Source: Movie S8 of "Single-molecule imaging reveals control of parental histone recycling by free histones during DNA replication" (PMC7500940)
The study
The authors assemble fluorescent nucleosomes from recombinant Xenopus histones on phage lambda DNA, stretch single DNA molecules by tethering both ends to the glass of a flow cell, and replicate them in nucleus-free Xenopus laevis egg extracts. They image by TIRF microscopy to study what happens to parental histones during replication. There are no cells in the picture.

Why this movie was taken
It is one example from a set showing single replication forks meeting nucleosomes on sparsely labelled DNA. Yellow is histone H4 labelled with Alexa Fluor 647 (H4-E63C). Red is Fen1-KikGR, a fluorescent fusion protein that decorates replication bubbles (newly replicated DNA). The DNA itself is not stained. Single merged view, one cropped DNA molecule lying horizontally. The extract appears to be the regular, undepleted one. It covers 10-46 min of imaging during replication, at about 1 min per frame; time zero is not stated for this movie. Scale bar 2 µm; original camera pixel 0.16 µm.

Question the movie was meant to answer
How do the labelled histone signals behave over time, in position and brightness, relative to the replicated DNA signal?

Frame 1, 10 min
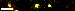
The system is a single phage lambda DNA, tethered at both ends and carrying sparse nucleosomes, in egg extract that supplies the replication machinery. In these nucleus-free extracts, MCM2-7 helicases are known to be loaded onto DNA without sequence preference, then activated as CMG, so that paired forks run outward from each origin. Fen1, which processes Okazaki fragment flaps, binds the replicated DNA, so Fen1-KikGR should appear as a tract whose ends approximate the forks. A fork must unwrap any nucleosome it meets. The parental H4, normally held with H3 as a tetramer, could then be passed locally to daughter DNA, pushed ahead of the fork, or lost into the extract, where unlabelled histones abound. The movie can tell these fates apart by whether an H4 focus is engulfed by the tract, travels with its tip, or disappears.

At 10 min the parental histones are in place and this stretch shows no clear replication. Two bright H4 foci sit about 2 µm apart on the central DNA, each probably one or a few nucleosomes, since closely spaced ones would merge optically. A third lies farther along; another, at the crop edge, may belong to a different molecule. No Fen1-KikGR tract rises above background, so any origin here has either not fired or has made a bubble too small to detect.

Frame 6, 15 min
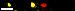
An origin has probably fired between the two central nucleosome foci. Fen1-KikGR first rises beside the larger H4 focus at 12 min, flickers while it is still weak at 13-14 min, and by 15 min forms a compact tract about 1 µm long, as expected if Okazaki fragments are accumulating in a young bubble.

The smaller H4 focus persists while Fen1 lies against it at 13 and 14 min, then is gone at 15 min, with the tract ending about where it had been. This abrupt loss without transfer is most simply read as parental H4 being evicted into extract when a fork arrives, though bleaching or a brief blink could mimic it.

The larger focus survives, shifting roughly 0.7 µm away from the bubble. Its neighbour shifted about 0.4 µm the same way before vanishing, while the distant focus barely moved. Much of this is therefore probably slack DNA redistributing between the tethers, and a gap now separates the larger focus from the Fen1 tract, so pushing by a fork is not established.

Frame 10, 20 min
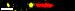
A pair of diverging forks is now enlarging the bubble. The Fen1-KikGR tract lengthens from about 1 to 3 µm, with both ends advancing, as expected when two CMG helicases leave one origin and Okazaki fragments accumulate behind them. Growth is fastest by 17-18 min and then slower. The fork nearer the surviving H4 focus gains little after 18 min, though it is too early to call that a stall.

That parental histone cluster remains bright and ahead of the fork. It retreats only about 0.3 µm while the tract end advances about 0.8 µm, so the gap roughly halves without clear contact. The distant focus drifts slightly the same way, so DNA slack probably explains part of the movement; a fork that has not arrived is unlikely to be pushing the cluster.

No lasting H4 focus reappears within or at the far end of the tract. This makes a brief blink less likely for the earlier loss and fits eviction, although bleaching remains possible.

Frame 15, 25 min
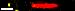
The fork has reached the larger parental histone cluster, and the cluster's H4 signal is then lost, most likely by eviction into the extract. The Fen1-KikGR tract closes the remaining gap by 22-23 min and abuts the H4 focus at 24 min, while the focus stays bright and retreats only about 0.2 µm. By 25 min the focus is gone, with no H4 signal resolved inside the tract or at its tip. Local transfer should have left H4 on the new DNA, and sustained pushing should have carried it along with the fork.

The distant, unreplicated H4 focus persists, which argues against a general loss of focus or excitation. Abrupt loss at contact, as with the first focus, makes eviction more likely than coincidental bleaching, though a blink needs later frames to exclude, and a faint remnant could hide beneath strong Fen1 signal.

The tract lengthens from about 3.2 to 4.3 µm, both ends advancing. The near end gains little after 22 min, perhaps because the nucleosomes slow this fork.

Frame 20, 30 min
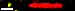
The two sister forks are moving independently. The fork that met the larger nucleosome cluster stays put from 25 to 28 min, to within about 0.2 µm because image compression squares off this tip, then advances about 0.5 µm by 30 min. It waits just short of where the H4 focus had been and then passes that site. Its sister advances about 0.9 µm over the whole interval, extending the Fen1-KikGR tract from about 4.3 to 5.6 µm. Because the sister keeps going, a general slowdown of the extract cannot explain the pause. The slow phase, which began near 22 min, outlasts the H4 signal by about 3 min. The labelled cluster therefore cannot be the whole obstacle: unlabelled histones, another bound protein or a helicase pause are possible causes.

The lost H4 does not return at the paused fork, inside the tract or at the tip once it moves again. Five further dark frames make a blink unlikely and strengthen the case for eviction, though bleaching remains possible. The distant H4 focus, still about 3 µm ahead on unreplicated DNA, stays bright with no net drift, as expected for nucleosomes no fork has reached.

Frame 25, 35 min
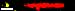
The fork heading toward the last H4 focus keeps copying DNA beyond the site where it paused. Its end of the Fen1-KikGR tract advances about 0.6 µm, unevenly. The tip fades back at 34 min and returns farther out at 35 min, more likely a dip in Fen1 signal or DNA motion than a reversing fork. The sister fork slows: its end gains roughly 0.4 µm by 33 min and then makes no clear progress, bringing the tract to about 6.2 µm. Its straight-cut edge is a compression effect, so it marks neither a roadblock nor the end of the DNA, and a small advance could be hidden there.

Evicted H4 still does not reappear as a stable focus on new DNA, as expected if it left for the extract. The distant parental H4 persists, its brightness and shape only flickering. It shifts about 0.3 µm away late on, but the fork remains roughly 2.5 µm short, so DNA slack explains this better than pushing. A Fen1 side projection at 35 min may be a daughter-strand loop, but one frame cannot establish that.

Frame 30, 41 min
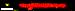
The fork facing the last parental H4 focus keeps unwinding and copying unreplicated DNA, still without reaching that nucleosome. Its end of the Fen1-KikGR tract advances about 0.9 µm, mostly by 38 min, then wavers until a small gain at 41 min. The sister end extends about 0.3 µm by 38 min and then fluctuates in place, bringing the tract to about 7.7 µm. The sister fork is therefore slow or pausing rather than permanently blocked, and there is still DNA beyond it.

The distant H4 focus shows no net drift as the fork closes from about 2.7 to 1.9 µm, so nothing suggests pushing ahead. It dims at 38 min together with the neighbouring focus and both recover, pointing to imaging; its smaller signal at 40-41 min is close to the dimmest values seen earlier, so it need not mean histone loss. No lasting H4 focus appears on the copied DNA, again consistent with eviction. The Fen1 side projection vanishes and one reappears at another site, perhaps slack daughter DNA.

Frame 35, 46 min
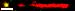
The bubble is still growing, now mainly through the sister fork, whose Fen1-KikGR end moves on at 43 min and gains about 0.4 µm. Having nearly stood still for minutes, it had been paused or slow rather than finished. The fork facing the last H4 gains only about 0.2 µm. That focus retreats similarly, keeping a gap near 1.9 µm, so DNA slack suffices to explain it.

The last parental H4 is intact, its brightness swinging from frame to frame without lasting loss. A broad Fen1 patch covers it only at 45 min, after fainter Fen1 flecks nearby at 42-43 min, so it is probably drifting material rather than a new bubble.

At 46 min, Fen1 drops out of about 0.7 µm behind the leading tip. Fen1 may have left matured Okazaki fragments, or the DNA may have swung out of the TIRF field; the rapid dip and recovery of this end at 34 min makes motion plausible, but one final frame cannot decide.

Overall, both H4 foci reached by forks vanished without lasting transfer, while the unreached one persists: eviction fits best in this molecule.

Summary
A single tethered phage lambda DNA carries sparse nucleosomes, and egg extract supplies the replication proteins. At 10 min the parental H4 foci are in place without a detectable bubble. An origin probably fires between the two central foci. Fen1-KikGR, which binds newly replicated DNA, rises there from 12 min and forms a 1 µm tract by 15 min, when the smaller H4 focus vanishes beside it. Two forks then diverge, and the tract reaches about 3 µm at 20 min. One fork closes on the larger H4 focus by 22-24 min, and that focus is gone at 25 min. This fork stays put until 28 min while its sister advances, then it resumes. The tract measures about 5.6 µm at 30 min and 8.2 µm at 46 min, including a late gap. This averages roughly 0.12 µm/min per fork. The distant H4 focus, which no fork reaches, persists throughout.

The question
The movie answers this partly. Both H4 foci met by forks stay bright until contact, then disappear within about a frame (14-15 and 24-25 min), with no lasting H4 signal on copied DNA or at a fork tip. Eviction fits best. The larger focus shifts about 1 µm before it is lost, mostly before the tract touches it, but slack DNA can explain this, so sustained pushing is not supported. The unreached focus persists with fluctuating brightness through 46 min, arguing against general signal loss. Bleaching at contact remains possible. In a companion movie showing transfer, H4 can be seen inside the Fen1 tract, so transfer of the whole bright cluster here should have shown, though a weak transferred remnant could still be hidden. Two encounters on one molecule cannot show how often transfer or sliding occurs.

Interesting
1. The fork that met the larger nucleosome cluster pauses from about 25 to 28 min, after its H4 is lost and just short of where it had been. Unlabelled histones, another bound protein or a helicase pause could hold it. The pause is fairly well supported, although compression limits the tip position to about 0.2 µm, and its cause is uncertain. Compare pauses at mapped nucleosomes with naked DNA, with a second histone labelled.

2. Sister forks advance independently: one continues during the other's pause, and itself slows from about 33 to 43 min. This suggests that the two replisomes need not move in step, with moderate confidence because tether slack and compression distort tip positions. Labelling CMG and fixed DNA landmarks would test it.

3. Fen1 signal shows transient side projections (35 and 41 min) and a gap behind the leading tip (46 min). These could be slack daughter-strand loops and Fen1 release after Okazaki fragment maturation, or DNA leaving the TIRF field. Confidence is low. Stain DNA at the end, label PCNA, and inhibit ligation to see whether Fen1 stays longer.

